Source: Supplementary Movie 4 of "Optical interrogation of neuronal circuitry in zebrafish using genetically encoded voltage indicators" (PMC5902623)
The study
The authors make transgenic zebrafish carrying genetically encoded voltage sensors and test whether these can be used to image membrane potential in neurons of the living fish.

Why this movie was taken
It is part of the test of the sensor ASAP1 in the brain. A paralysed Tg(elavl3:GAL4-VP16;UAS:ASAP1) fish at 6 dpf, with ASAP1 mainly in neurons, has the skin over the cerebellum removed. A glass pipette on the cerebellum delivers electrical stimulation at 0.96 s (in most experiments, 20 pulses of 1 ms at 33 Hz). The field covers cerebellum and optic tectum; neither they nor the pipette are labelled in the frames. ASAP1 dims on depolarisation, so the pseudocolour shows -ΔF/F0 (bar 0.3 to 3.0, probably percent): blue is a small drop in fluorescence, red a large one. This is not raw fluorescence. Single panel, camera imaging at 100 Hz; the file has fewer frames, with the clock running from 0.00 to 5.00 s. Scale bar 50 µm.

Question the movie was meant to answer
Does the ASAP1 signal change after electrical stimulation, and if so where, when and for how long?

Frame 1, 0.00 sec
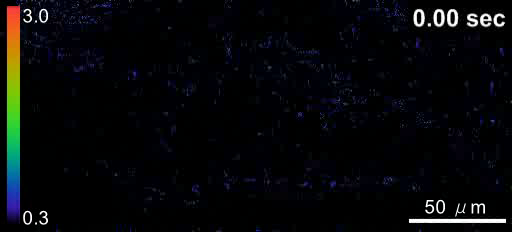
The neurons of the cerebellum and optic tectum are at their pre-stimulus baseline, with no group of them depolarising together: the map holds only scattered specks near the 0.3 threshold, without a coherent patch, which is probably noise.

ASAP1 sits in the neuronal membrane, where a voltage-sensing domain is coupled to a circularly permuted GFP. Depolarisation shifts the sensing domain and dims the GFP, so a rise in this map reports membranes becoming more positive. Because elavl3 drives expression across many neuron types, each spot probably sums somata and neuropil.

In zebrafish cerebellum, granule cells excite Purkinje cells through parallel fibres, climbing fibres from the inferior olive excite them strongly, and Purkinje cells inhibit the eurydendroid output neurons, some of which project toward midbrain targets. A current pulse from the pipette at 0.96 s should open voltage-gated sodium channels in nearby axons and cell bodies, and synapses could then spread the activity. The test is whether depolarisation stays local or reaches the tectum, and how quickly membranes recover.

The dark map does not prove silence. Sparse, unsynchronised spikes could fall below threshold, and hyperpolarisation, which brightens ASAP1, is not displayed. Paralysis removes muscle-driven movement as a major source of false signal.

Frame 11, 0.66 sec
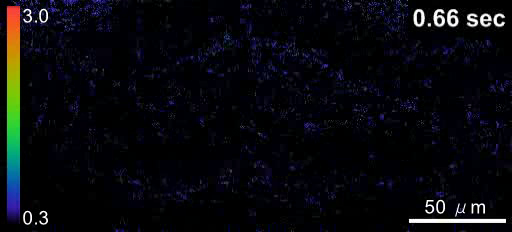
The cerebellar and tectal neurons are still unstimulated, with 0.3 s left before the pulses, and no population depolarises together. ASAP1 dimming stays near the 0.3 threshold, and specks come and go without growing into a patch or spreading. They are somewhat more numerous than at the start, most densely at the upper margins, and they repeatedly trace a faint arch and a lower band.

That recurrence refines my first note: the specks are not wholly random in space. The arch and band probably follow anatomical boundaries, where heartbeat-driven displacement, which paralysis does not stop, can mimic dimming. Weakly fluorescent tissue also gives noisier ΔF/F. The slight overall increase could be photobleaching, since lost GFP fluorescence reads here as depolarisation. Weak spontaneous synaptic activity cannot be excluded, but spikes lasting milliseconds would hardly keep the same outlines visible.

A genuine evoked response should therefore exceed this background and be time-locked to 0.96 s.

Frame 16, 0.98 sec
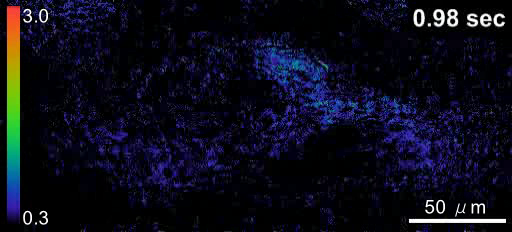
Cerebellar neurons have now depolarised together, and the timing ties this to the stimulus: ASAP1 dimming is still at background at 0.92 s, but by 0.98 s, about 20 ms after stimulation begins, it forms a continuous band. It runs from a patch near the midline obliquely outward, just inside the arch, with local averages near 0.5 and the strongest points about 0.8. Weaker depolarisation appears in the caudolateral cerebellum on both sides, while a pocket beneath the band stays near baseline. The upper margins, probably caudal tectum, have not changed, so the earliest response is cerebellar.

If the usual 33 Hz train was used, only the first pulse has been delivered. Current probably excites axons and somata directly in the band, with the pipette perhaps nearby. Parallel fibres, which run mediolaterally, could carry spikes to the other side within milliseconds, and synapses may already contribute; this sampling cannot order them. Movement could explain the thin bright edge, but hardly the filled patch.

The specks did not keep increasing before the stimulus, which weakens my photobleaching suggestion.

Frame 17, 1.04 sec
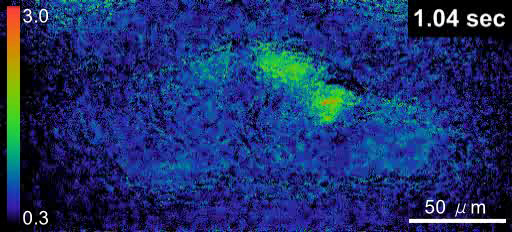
Depolarisation has both deepened and spread as the stimulus continues, and it has probably reached the optic tectum. ASAP1 dimming at both upper margins, unchanged at 0.98 s, more than doubles to nearly 0.7. These margins lie rostral and lateral to the arch, which matches the cerebellum's rostral border in the same fish line, so they are probably caudal tectum. Eurydendroid cells are known to send cerebellar output there (PMC3612595), but current spread or scattered light could also contribute.

Within the cerebellum, the patch near the midline reaches about 1.4, and a second focus some 30 µm farther out along the band nearly 1.9. Weaker depolarisation covers most of the field, including a patch across the midline, both caudolateral regions and the pocket that looked quiet before. If the usual train was used, about three pulses have arrived. Membranes that do not fully repolarise between pulses, recruitment of more neurons or potassium build-up could deepen the response; part of the growth may be sensor lag, since about a quarter of ASAP1's response takes over 100 ms in cultured cells (PMC5584994).

The narrow non-dimming strip beside the core could be inhibited tissue, a displaced edge or the pipette.

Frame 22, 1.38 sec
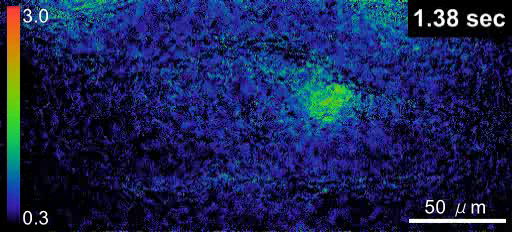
Cerebellar depolarisation is retreating to the core while, if the usual train was used, pulses are still arriving: about 14 of 20 by 1.38 s. The core peaks around 1.12 s and has lost only about 15% since. The oblique band near the midline, the patch across the midline and the caudolateral regions fade together, each losing about half or more of its evoked ASAP1 dimming by 1.38 s.

The probable tectal margins behave differently. They keep rising to about 0.85 at 1.12 s, after the band near the midline has begun to fade, and still hold 0.7 to 0.8 at 1.38 s. A field-wide shift would not give such different courses, so this looks like a slower, lasting tectal response, perhaps driven by cerebellar output or by directly stimulated fibres.

Core neurons may be driven by each pulse or held depolarised by accumulated potassium. Conducted and synaptic activity elsewhere in the cerebellum could fail at 33 Hz through transmitter depletion, sodium-channel inactivation or growing inhibition from Purkinje cells and interneurons. The map cannot separate these.

The non-dimming strip noted at 1.04 s thins and extends along the arch, so a displaced tissue edge now seems likelier than the pipette or inhibition.

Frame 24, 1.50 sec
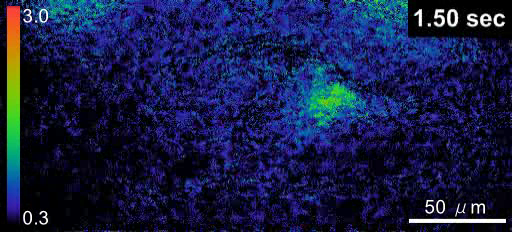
Neurons in the core and at the probable tectal margins remain depolarised while the rest of the cerebellum moves closer to baseline. Within the cerebellum the response is now nearly confined to a patch roughly 25 µm across. ASAP1 dimming there slips only slightly from 1.38 to 1.50 s, with its strongest points still near 1.7, whereas the oblique band near the midline falls to about a third of its peak. The tectal margins hold near 0.7 to 0.8, about three times their level before the stimulus.

If the usual train was used, about 18 of 20 pulses have arrived. The near-plateau in the core suggests that each pulse's depolarisation is roughly balanced by repolarisation through potassium channels and the sodium pump, with conducted or synaptic activity waning elsewhere in the cerebellum, but sustained potassium build-up would look similar.

A weak fringe still flanks the core on both sides, perhaps neurites of the driven cells, or scattered light. Decay after about 1.53 s should show whether the core depends on continuing pulses.

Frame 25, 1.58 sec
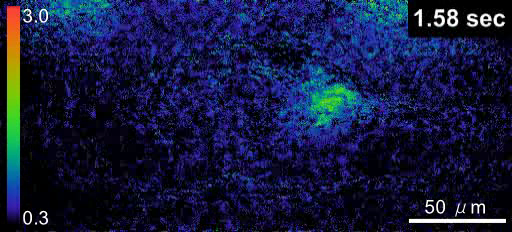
Neurons in the core stay depolarised about 45 ms after the last pulse, if the usual train ended near 1.53 s. ASAP1 dimming in the patch has dropped only a few percent since 1.50 s. In cultured cells about two thirds of ASAP1's recovery takes a few milliseconds and the rest close to 0.2 s (PMC5584994), so membranes that had repolarised fully would already have lost most of this signal; they are probably slow to recover.

That weakens my earlier idea that each pulse directly sustains the core. Extracellular potassium built up during the train could hold neurons depolarised until it is cleared. Slow glutamate-receptor currents or continued firing could do the same, and a longer train in this fish cannot be excluded. Local tissue displacement remains possible.

The rest of the cerebellum, including the side across the midline, drifts slightly closer to baseline. The probable tectal margins do not follow it: they stay near 0.65 to 0.8, more strongly on the core's side. The lasting depolarisation is therefore local within the cerebellum but probably shared with the tectum.

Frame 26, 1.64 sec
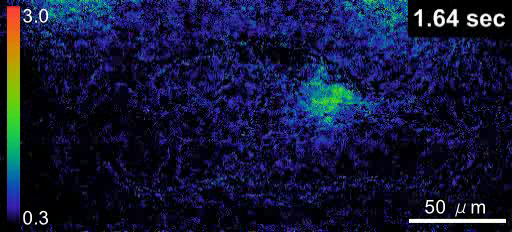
Core neurons remain depolarised about 110 ms after the last pulse, if the usual train ended near 1.53 s, but they are slowly repolarising. ASAP1 dimming keeps its position, with its strongest points a little above 1.5; its mean has fallen about 5% since 1.58 s, and the strongly dimmed area has thinned, mostly along the lower side. This is very slow compared with the rise within 20 ms of stimulus onset.

The sensor's slow component could still hold back perhaps a fifth of the signal at this time, so most of what remains is better explained by membranes that are still depolarised, provided the train has ended. Gradual potassium clearance by glia and pumps fits, as does continued local firing; damage or displacement near the pipette is also possible.

The probable tectal margins also ease slightly, to about 0.6 opposite the core and 0.7 on its side. Elsewhere, including across the midline, neurons show no renewed response. Thin curved outlines reappear there, more like shifting tissue edges than activity.

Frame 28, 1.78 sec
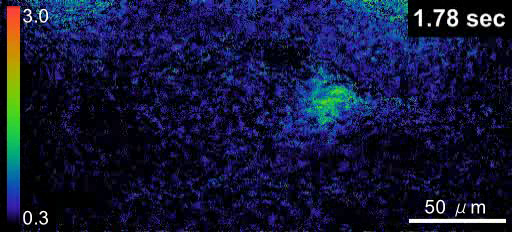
Core neurons are still depolarised about 250 ms after the last pulse, if the usual train ended near 1.53 s, and they have barely repolarised over this interval. Mean ASAP1 dimming in the patch is unchanged between 1.64 and 1.78 s, with the strongest points near 1.5.

Sensor lag now explains little of this, and so would synaptic currents through AMPA receptors, which normally last only milliseconds. Slower sources fit better: potassium still being cleared by glia and the sodium pump, NMDA or metabotropic glutamate receptor currents, or continued firing. Purkinje neurons in larval zebrafish have a depolarised, tonically firing state that injected current can switch on (PMC4584246), which is another candidate. The map cannot choose among them.

The probable tectal margin opposite the core recovers a little sooner than the one on its side, so the tectal response is fading unequally. The thin curved outlines fade by 1.78 s while the core holds, so the movement suspected there probably does not produce the core signal; a lasting local displacement or injury from the current still could. Neurons across the midline in the cerebellum show no coherent response.

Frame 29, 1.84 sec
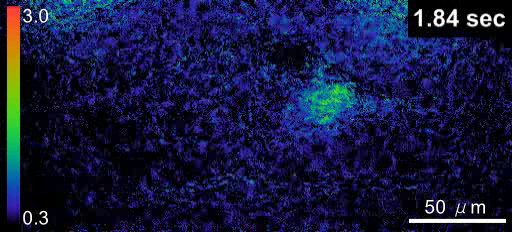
Core neurons remain depolarised about 310 ms after the last pulse, if the usual train ended near 1.53 s, with at most a slight further loss since 1.78 s. ASAP1 dimming is still close to 1.5 at its strongest and stays in the same patch. The depolarised area is not spreading into neighbouring tissue, which argues against a regenerative wave such as spreading depolarisation. In cortex those move at 2 to 9 mm/min (PMC5602748), or roughly 10 to 45 µm in 310 ms, and no such advance is seen, though a slow one could still be missed over so short a time. A local, slowly cleared cause, such as raised potassium or prolonged receptor current, still fits, as does injury near the pipette.

The thin lower band strengthens slightly along with most of the field while the core does not. This suggests a small field-wide fluctuation, perhaps movement or illumination, rather than renewed firing. The probable tectal margins stay above their pre-stimulus level. Neurons across the midline show only scattered flecks, with no coherent second response.

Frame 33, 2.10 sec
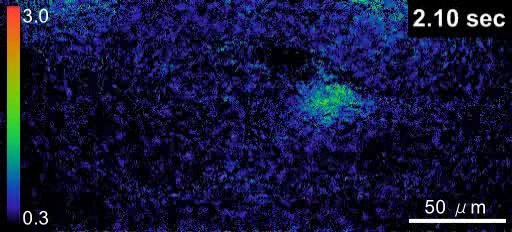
Core neurons are still depolarised about 570 ms after the last pulse, if the usual train ended near 1.53 s, and they are repolarising very slowly. Mean ASAP1 dimming in the patch declines steadily, by about 7% since 1.84 s and 16% since 1.58 s; its strongest points are now about 1.4. This pace suits a slow process, such as potassium taken up by glia and pumped back into neurons, or fading metabotropic receptor current. Permanent injury would more likely give a fixed plateau. The patch keeps its place without spreading, which adds a little more evidence against a regenerative wave.

The tissue near the midline that depolarised strongly at the start has done the opposite: it is now a dark patch with fewer flecks than before the stimulus, while its mirror position across the midline still has them. Its neurons may have repolarised past baseline, through after-hyperpolarisation or Purkinje and interneuron inhibition. Because brightening is not displayed, this rests on missing flecks, and shifted tissue could look the same.

The probable tectal margins continue to fall. Across the midline, neurons show only changing flecks and no coherent late response.

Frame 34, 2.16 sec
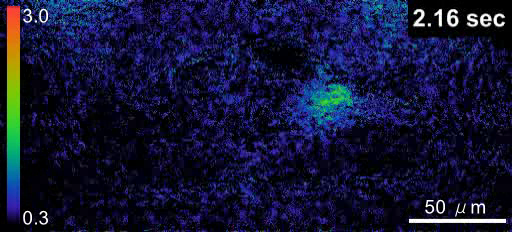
Core neurons remain depolarised about 630 ms after the last pulse, if the usual train ended near 1.53 s, and over this single 60 ms step they have not measurably repolarised. ASAP1 dimming is a little under 1.5 at its strongest, now gathered more on the upper side away from the midline, while weaker dimming fills the rest of the same patch. A step this short says little about the slow decline seen since 1.58 s, which is still the better guide: slow potassium clearance or prolonged receptor current fits it, and some fixed injury or displacement could lie beneath it.

The dark patch near the midline deepens slightly, still consistent with neurons there held below baseline, or with shifted tissue. Across the midline, a faint thin arch reappears along the cerebellum's rostral border, where similar outlines came and went before, including before the stimulus. It is a line rather than a filled patch, and the core does not strengthen or spread with it, so an edge effect is likelier than a late synaptic response. Cerebellar neurons outside the core show no coherent second depolarisation.

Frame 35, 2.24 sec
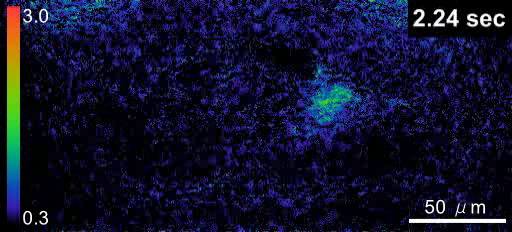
Core neurons stay depolarised about 710 ms after the last pulse, if the usual train ended near 1.53 s. ASAP1 dimming in the patch drops by about 8% in this step, with its strongest points near 1.4, but most of the field, including the probable tectal margins and tissue far from the core, drops by a similar amount. The core's excess over its surroundings is nearly unchanged, so this step is mainly a field-wide shift, from movement or illumination, and not a burst of recovery in the core. It cannot separate slow potassium clearance or prolonged receptor current from injury or displacement; a decline over the remaining seconds would be more telling.

Across the midline, the faint arch has largely gone while the core holds, as expected for an edge effect. A small spot just above the core and weak flecks beside it could be neurites of depolarised cells. Cerebellar neurons farther away show no coherent late response, and the patch near the midline stays dark.

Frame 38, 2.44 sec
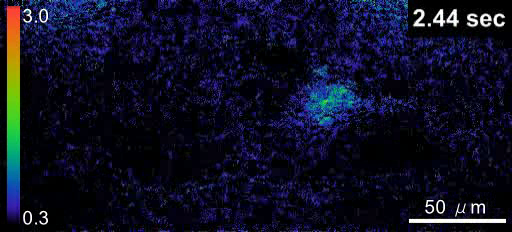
Core neurons are still depolarised about 910 ms after the last pulse, if the usual train ended near 1.53 s, but they are recovering. Mean ASAP1 dimming in the patch falls a further 15% or so between 2.24 and 2.44 s, its strongest points drop from about 1.4 to 1.2, and the area above 1 halves. The core's excess over nearby tissue also shrinks, so this is more than the field-wide fluctuation. The pace still fits slow potassium clearance or fading receptor current; injury or displacement could account for part of what remains.

The small extension just above the core keeps recurring in nearly the same place, so it is unlikely to be chance flicker. It could be neurites or a few neighbouring cells sharing the lasting depolarisation, though an edge of displaced tissue would look similar.

The probable tectal margins are now only a little above their pre-stimulus level relative to the rest of the field, so their response has lasted roughly a second beyond stimulus onset and then largely gone. Elsewhere, including across the midline, the weak flecks thin, so neurons there show no late response.

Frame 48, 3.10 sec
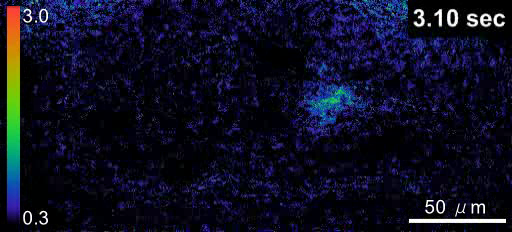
Core neurons are still depolarised about 1.6 s after the last pulse, if the usual train ended near 1.53 s, and they are repolarising very slowly. Mean ASAP1 dimming in the patch holds nearly level from 2.44 to 2.90 s, with strongest points near 1.2, then slips by about a tenth by 3.10 s as the weaker dimming around it thins. Sensor lag and fast synaptic currents cannot last this long; slow potassium clearance, metabotropic current or continued firing could, as could injury or displacement.

From 2.76 s the strongest signal keeps returning along the same oblique ridge, so the unevenness is probably real: some neurons or neurites may stay more depolarised, or contain more sensor.

The upper margin on the core's side rises slightly until about 2.9 s and falls back, while most of the field wavers with it, so this is more likely a field-wide fluctuation than a second tectal response. The patch near the midline stays dark. Neurons across the midline show no late response.

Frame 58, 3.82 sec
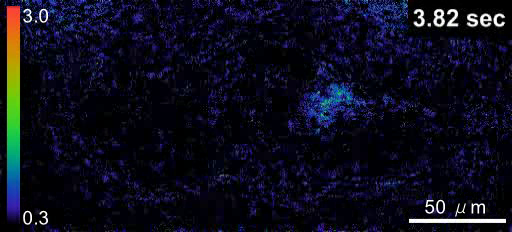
Core neurons continue to repolarise slowly: about 2.3 s after the last pulse, if the usual train ended near 1.53 s, they are still above baseline. Mean ASAP1 dimming in the patch falls by about a fifth between 3.10 and 3.5 s, its strongest points drop from about 1.2 to 1, and it then stays level through 3.82 s. The patch keeps its place but shrinks: the area dimmed by more than 0.6 goes from roughly 15 to 10 µm across. Its rim sinks below that level while the oblique ridge stays strongest, as expected if all its neurons recover together from unequal levels. The depolarisation does not spread.

A decline this slow fits potassium clearance by glia and pumps, or a fading metabotropic current. It counts against injury or displacement as the whole cause, but displaced tissue could also relax slowly.

The upper margins weaken too, so a field-wide baseline shift accounts for part of the core's fall, though the core's excess over its surroundings also shrinks. Neurons across the midline show no late response.

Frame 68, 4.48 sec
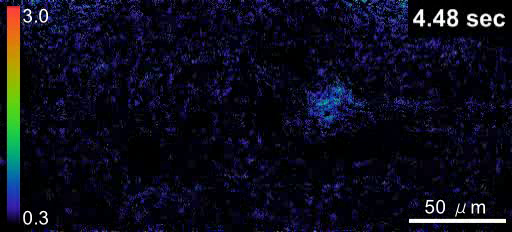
Core neurons are still depolarised almost 3 s after the last pulse, if the usual train ended near 1.53 s, and any further repolarisation is too slow to resolve between neighbouring frames. Mean ASAP1 dimming in the patch sinks slightly from 3.82 to 4.14 s, climbs by a fifth near 4.28-4.34 s, then returns by 4.48 s; the strongest points stay near 0.9 to 1. The rest of the field wavers at the same time, so part of the rebound is a shared fluctuation, and it is not good evidence of renewed firing. Slow potassium clearance or metabotropic current remains possible, while such a long tail leaves room for a lasting injury or displacement component.

A weak streak repeatedly runs from the core away from the midline. It could be depolarised neurites, perhaps parallel fibres, but it is near threshold and follows the cerebellum's rostral border, where flecks also appeared before the stimulus, so a tissue edge is likelier. Neurons across the midline show no coherent late response.

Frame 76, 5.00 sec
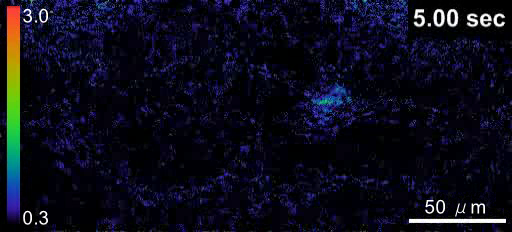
Core neurons have still not returned to baseline when the recording ends, about 3.5 s after the last pulse if the usual train ended near 1.53 s. The core's excess ASAP1 dimming over nearby tissue is now about a third of its peak. At 5.00 s a small spot on the oblique ridge rises just above 1 while the rest of the patch does not strengthen, so this single step is not evidence of renewed firing. Its position does support some neurites or cells there being more depolarised or richer in sensor. The patch near the midline remains dark, as if held below baseline or displaced. Neurons across the midline show no coherent late response.

Overall, the circuit responded in three parts. A widespread cerebellar depolarisation began within tens of milliseconds, probably conducted and synaptic, and faded largely during stimulation. A probable tectal response began one sample later and lasted about a second. A local core outlasted both by seconds while slowly recovering; potassium clearance or metabotropic current could explain this tail, but without full recovery, local injury or displacement remains possible. The tectal reading depends on position alone.

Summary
ASAP1 in neuronal membranes dims when neurons depolarise, so the map follows the summed voltage of many cells. Until 0.92 s, cerebellar and tectal neurons showed no coherent depolarisation. By 0.98 s, about 20 ms after stimulation began, cerebellar neurons depolarised in a band running obliquely from near the midline and, weakly, in the caudolateral cerebellum on both sides. By 1.04 s dimming neared 2 in a core and covered most of the field weakly, now including the upper margins, probably caudal tectum, which peaked near 0.85 at 1.12 s. Current probably excited axons and somata near the pipette directly, with parallel fibres, synapses and perhaps eurydendroid output, which is known to reach the tectum (PMC3612595), carrying activity farther.

The band near the midline, the patch across the midline and the caudolateral cerebellum faded together, mostly by about 1.5 s, while pulses were still arriving if the usual train was used (ending near 1.53 s). The tectal margins stayed high until then and fell over about the next 0.6 to 0.9 s. A core about 25 µm across remained depolarised and recovered slowly, its strongest points falling from about 1.6 at 1.58 s to 1.2 at 2.44 s and 1 from 3.4 s, and it shrank. It had not reached baseline at 5.00 s. Slow potassium clearance or metabotropic current could hold it there; injury or displaced tissue could too.

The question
The movie largely answers this. The ASAP1 signal does change after stimulation: no coherent patch exists at 0.00-0.92 s, and one appears by 0.98 s, so the onset is clear to within about 60 ms of sampling. The response is strongest in one cerebellar core about 45 µm from the midline, with brief, weaker dimming over most of the cerebellum. The upper margins carry weak flecks before the stimulus, but their dimming more than doubles between 0.98 and 1.04 s and follows its own slower course, so a tectal response is probable and begins at least one sample after the cerebellar one. Its identity rests on position, since regions are unlabelled, although the recurring arch and lower band match the cerebellar borders in the same fish line. The cerebellar response has largely retreated to the core by 1.50 s; the tectal one lasts about a second; the core persists at 1.84, 2.44 and 5.00 s, so its full duration is unknown. One trial without a no-stimulus control cannot exclude movement or scattered light.

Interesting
First, core neurons stay depolarised for seconds after the usual train would have ended. This could reflect potassium build-up, metabotropic glutamate current, the depolarised firing state known in larval zebrafish Purkinje neurons (PMC4584246) or injury. I am confident that the signal persists and slowly declines, but not of its cause. Potassium-selective electrodes, mGluR1 blockers, graded currents, a longer recording and a voltage-insensitive membrane GFP would separate these.

Second, the probable tectal response begins later than the cerebellar band and outlasts most of the cerebellar response, which fades during the train. Transmitter depletion, sodium-channel inactivation or growing inhibition could end the cerebellar part, while relayed or recurrent tectal activity could sustain the other. I am fairly sure of the order and unsure of the mechanism. Sectioning or silencing eurydendroid axons, glutamate or GABA-A receptor blockers and different pulse rates, with the stimulus times recorded, would test it.

Third, the patch near the midline, among the first to depolarise, has fewer flecks than before the stimulus from about 2.1 s onward (2.44, 5.00 s). Its neurons may be hyperpolarised below baseline, by after-hyperpolarisation or inhibition, or the tissue may have shifted. My confidence is low because brightening is not displayed. A map showing both signs, GABA-A receptor blockade and the voltage-insensitive control would show which.

